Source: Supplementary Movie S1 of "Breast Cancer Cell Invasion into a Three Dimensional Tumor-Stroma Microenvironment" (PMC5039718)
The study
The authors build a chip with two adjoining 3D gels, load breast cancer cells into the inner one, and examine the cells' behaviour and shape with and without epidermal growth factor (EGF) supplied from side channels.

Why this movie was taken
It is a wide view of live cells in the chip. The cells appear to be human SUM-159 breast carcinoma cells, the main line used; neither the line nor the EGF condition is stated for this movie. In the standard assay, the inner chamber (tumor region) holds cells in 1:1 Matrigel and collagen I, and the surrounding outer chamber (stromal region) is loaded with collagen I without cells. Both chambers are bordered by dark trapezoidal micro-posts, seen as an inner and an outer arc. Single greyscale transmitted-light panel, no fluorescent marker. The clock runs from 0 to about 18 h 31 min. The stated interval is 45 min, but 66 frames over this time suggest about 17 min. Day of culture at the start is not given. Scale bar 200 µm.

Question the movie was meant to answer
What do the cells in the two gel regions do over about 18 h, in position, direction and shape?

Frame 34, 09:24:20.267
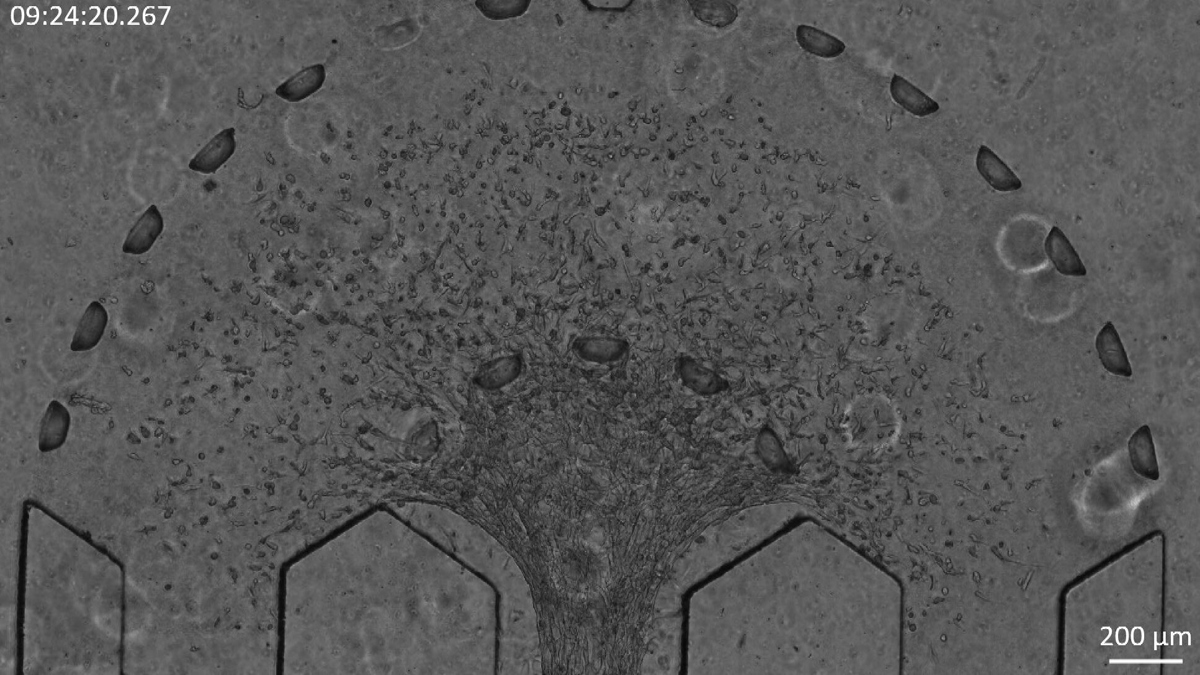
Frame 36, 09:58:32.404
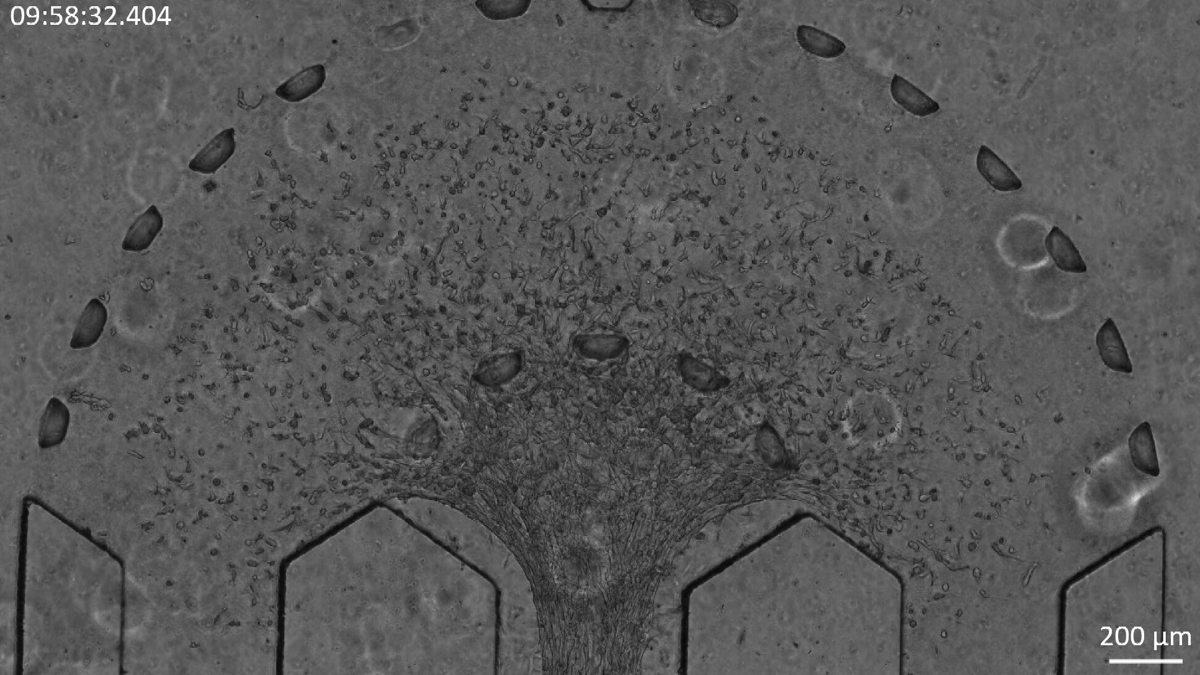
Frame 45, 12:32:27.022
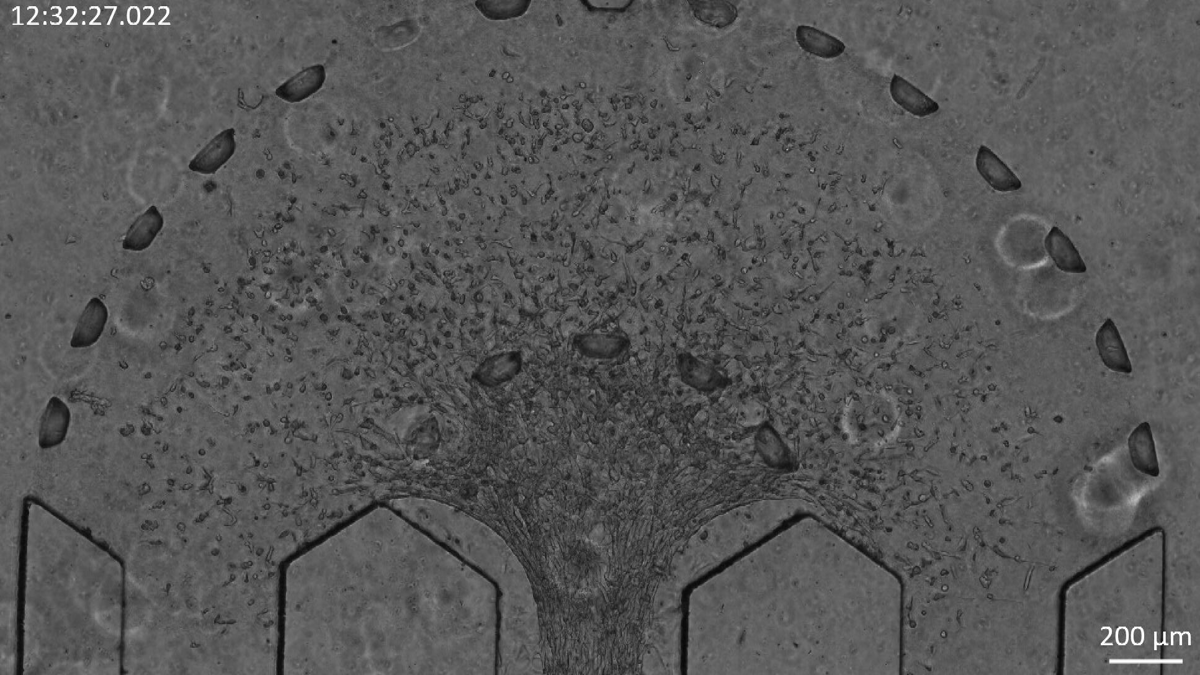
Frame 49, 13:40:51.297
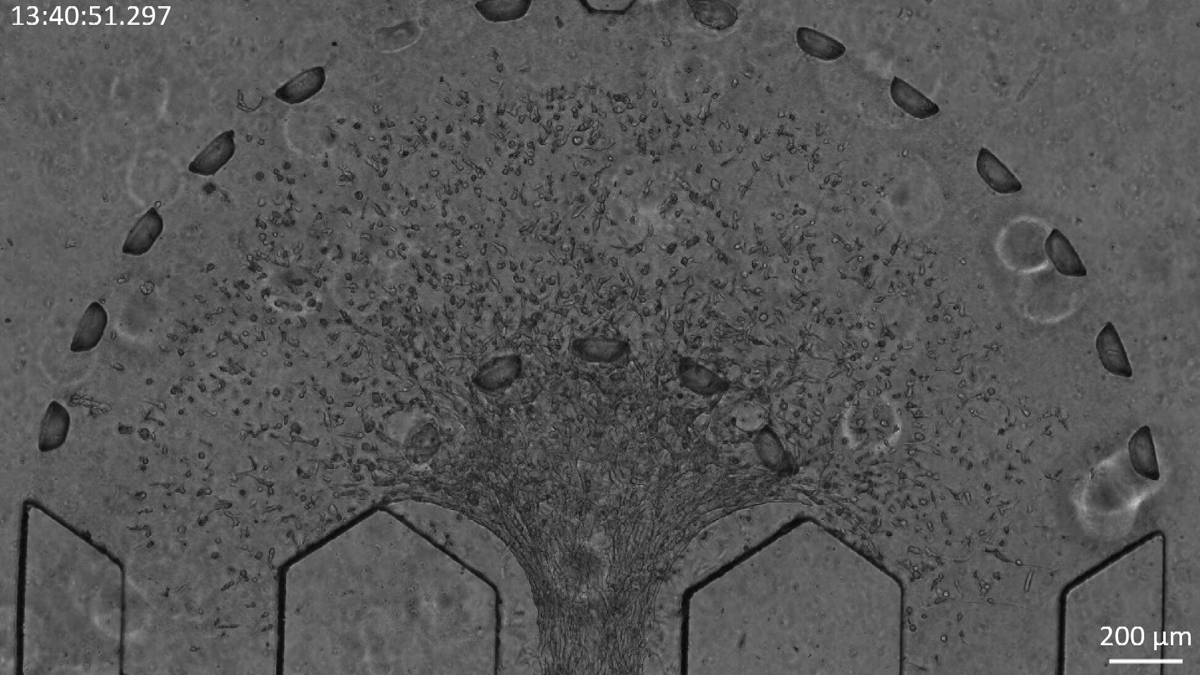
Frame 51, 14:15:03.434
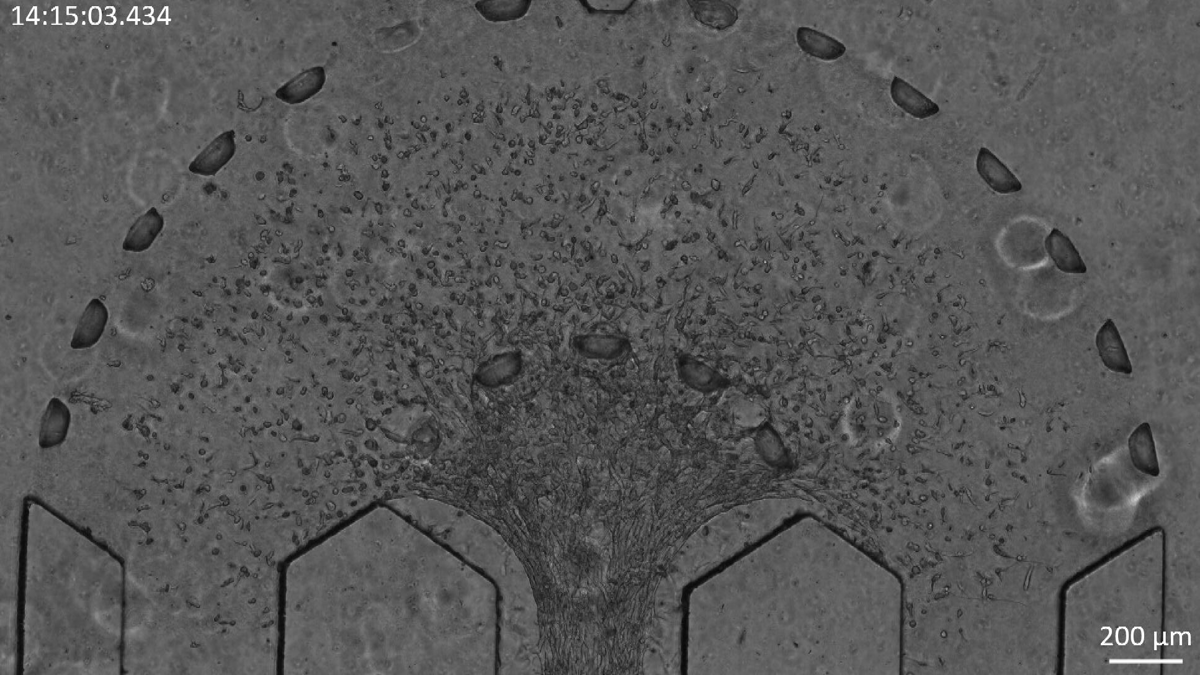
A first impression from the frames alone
Right-edge retreat speeds up in the period when the right-hand hole opens. From the distances in the notes, the left edge retreats at a fairly steady pace (about 25 µm by 9.4 h, 45 µm by 18.5 h). The right edge moves only about 10 µm by 9.4 h but about 35 µm by the end, so its mean rate rises from roughly 1 to nearly 3 µm per hour. The clear patch on the same side appears at about 10-12 h. Inference: partial loss of an anchor may let the right side of the stressed tissue shorten faster, so local rupture and edge recoil could be mechanically coupled. The reverse order, with stronger pulling causing the hole, is equally possible.

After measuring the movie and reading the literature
Right edge of shrinking gel keeps steady pace
A cell-packed gel pulls away from the right wall of its chamber at a steady pace while a hole opens beside a nearby post; only its visible outline looks faster, clearly so on one stretch, so the hole and a faster edge do not appear to be linked.

The inner gel has become a dense, fibrous tissue that has drawn away from both hexagonal walls. The first reader saw its right edge speed up after 9.4 h, when a hole opens at a nearby post, and proposed that the two are coupled.

The tests needed are the speed of the tissue, the speed of the outline, and their order against the hole. A causal test, cutting or blocking tension, cannot be run on this movie.

The picture drifts by up to about 50 µm. After registration to the walls, residual wall motion is at most 0.15 µm/h. Tissue just behind the right edge moves inward at 1.29 µm/h before frame 34 and 1.20 after; an artificial rise of 1.8 was recovered as 1.73. Along the arc, 0 of 8 lines show a tissue rise above 0.5 µm/h. Two lines near the hole do rise, by 0.45 and 0.30, which goes against me but is far below the roughly 2 µm/h claimed.

The outline behaves differently. It rises by more than 1 µm/h on 1 of 7 traceable lines, the one furthest from the hole (1.60 to 3.90), with a break at frame 45. Two other lines rise by about 0.5. A rise first measured on a middle line did not repeat. On the breaking line the outline moved 41 µm but the tissue 29. There, at least two small dark bodies remain in the gap while a smooth rim passes them. I infer that a loose fringe parted from a taut rim; peeling of the outermost strand itself is not excluded.

The hole is real: one pale patch, visible with cells by about frame 28 and emptied in frames 43-52. Tissue beside it was already moving away at about 2 µm/h, without a step on opening. Mirrored tissue at the left post speeds up similarly, 1.25 to 3.10 µm/h against 1.16 to 2.70, and has a bare rim. Pulling may therefore open gaps at posts, but that cause is untested. Motion at the right edge also turns more sideways with time, and the corner quarter of the gap widens faster; both limit the claim of perfectly steady behaviour.

The paper describes gaps by posts in pure gels and names proteolysis or tension. Its Fig. S3 shows holes and a retracted mass in a -EGF device on day 4, without comment. Hole opening by contraction is known in cell sheets. The proposed coupling is not supported; the remainder is ordinary gel retraction in one device.

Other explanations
1. Hole opening lets the edge recoil (about 0.06). For: the one repeatable outline break, frame 45, falls within hole clearing; +0.45 and +0.30 on two near-hole lines. Against: 0 of 8 tissue lines reach even +0.5; the break is on the line furthest from the hole; six windows near the hole already move left at about 2 µm/h from frames 11-33, with no step when it empties (-2.21, -2.75, -2.06, -3.04).
2. Stronger pulling opens the hole and speeds the edge (about 0.1). For: leftward speed near the hole rises -1.16 to -2.70 µm/h between halves. Against: mirrored tissue on the left rises similarly (1.25 to 3.10) and a bare rim lies round the left post; normal edge speed stays flat. Pulling may cause the hole without affecting edge speed.
3. Outermost strand alone tightens or peels on the far stretch (about 0.05). For: smooth rim in a check. Against: nothing decisive.
4. Drift, registration or focus alone (about 0.04). Residual wall motion is at most 0.15 µm/h, and lines on one wall disagree. Focus change was not measured separately.
Proteolysis remains possible for the hole.

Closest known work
Nearest: PMC5039718 itself (passages, figures and supplement opened): post-side gaps and, in Fig. S3, holes and a retracted tumour mass are already shown; edge speed and order are not. PMC10008632 (passages opened): contraction opens a hole in a smooth muscle cell sheet, followed by retraction; same kind of event, but a 2D sheet and a retraction after the hole that is not seen at this edge. PMC3167843 (passages opened): epithelial sheet recoils when bonds are cut by trypsin. PMC6702460 (passages opened): fibroblast gel contraction in a microscale device. What is left as new is only a per-line time course in one device, in which edge speed does not change as the hole opens.

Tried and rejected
My earlier draft treated a break on the middle line as part of the result; a second trace at the same wall point did not repeat it, so it is dropped. R2 outline rates (7.49 to -3.16) are a tracking failure and not used; some left traces also jump (L5, where the outline and tissue part by 18 µm; L6). The window tracker gave 1.23 µm/h vertical drift for walls in the last window; patch registration shows at most 0.21, so it is a tracker slip along straight diagonal walls, but it warns against reading small vertical changes. Hole area below about 3,000 µm² is threshold background. Right horizontal neck lines have a faint rim. Other posts shift by several px against the walls and were not used for registration.

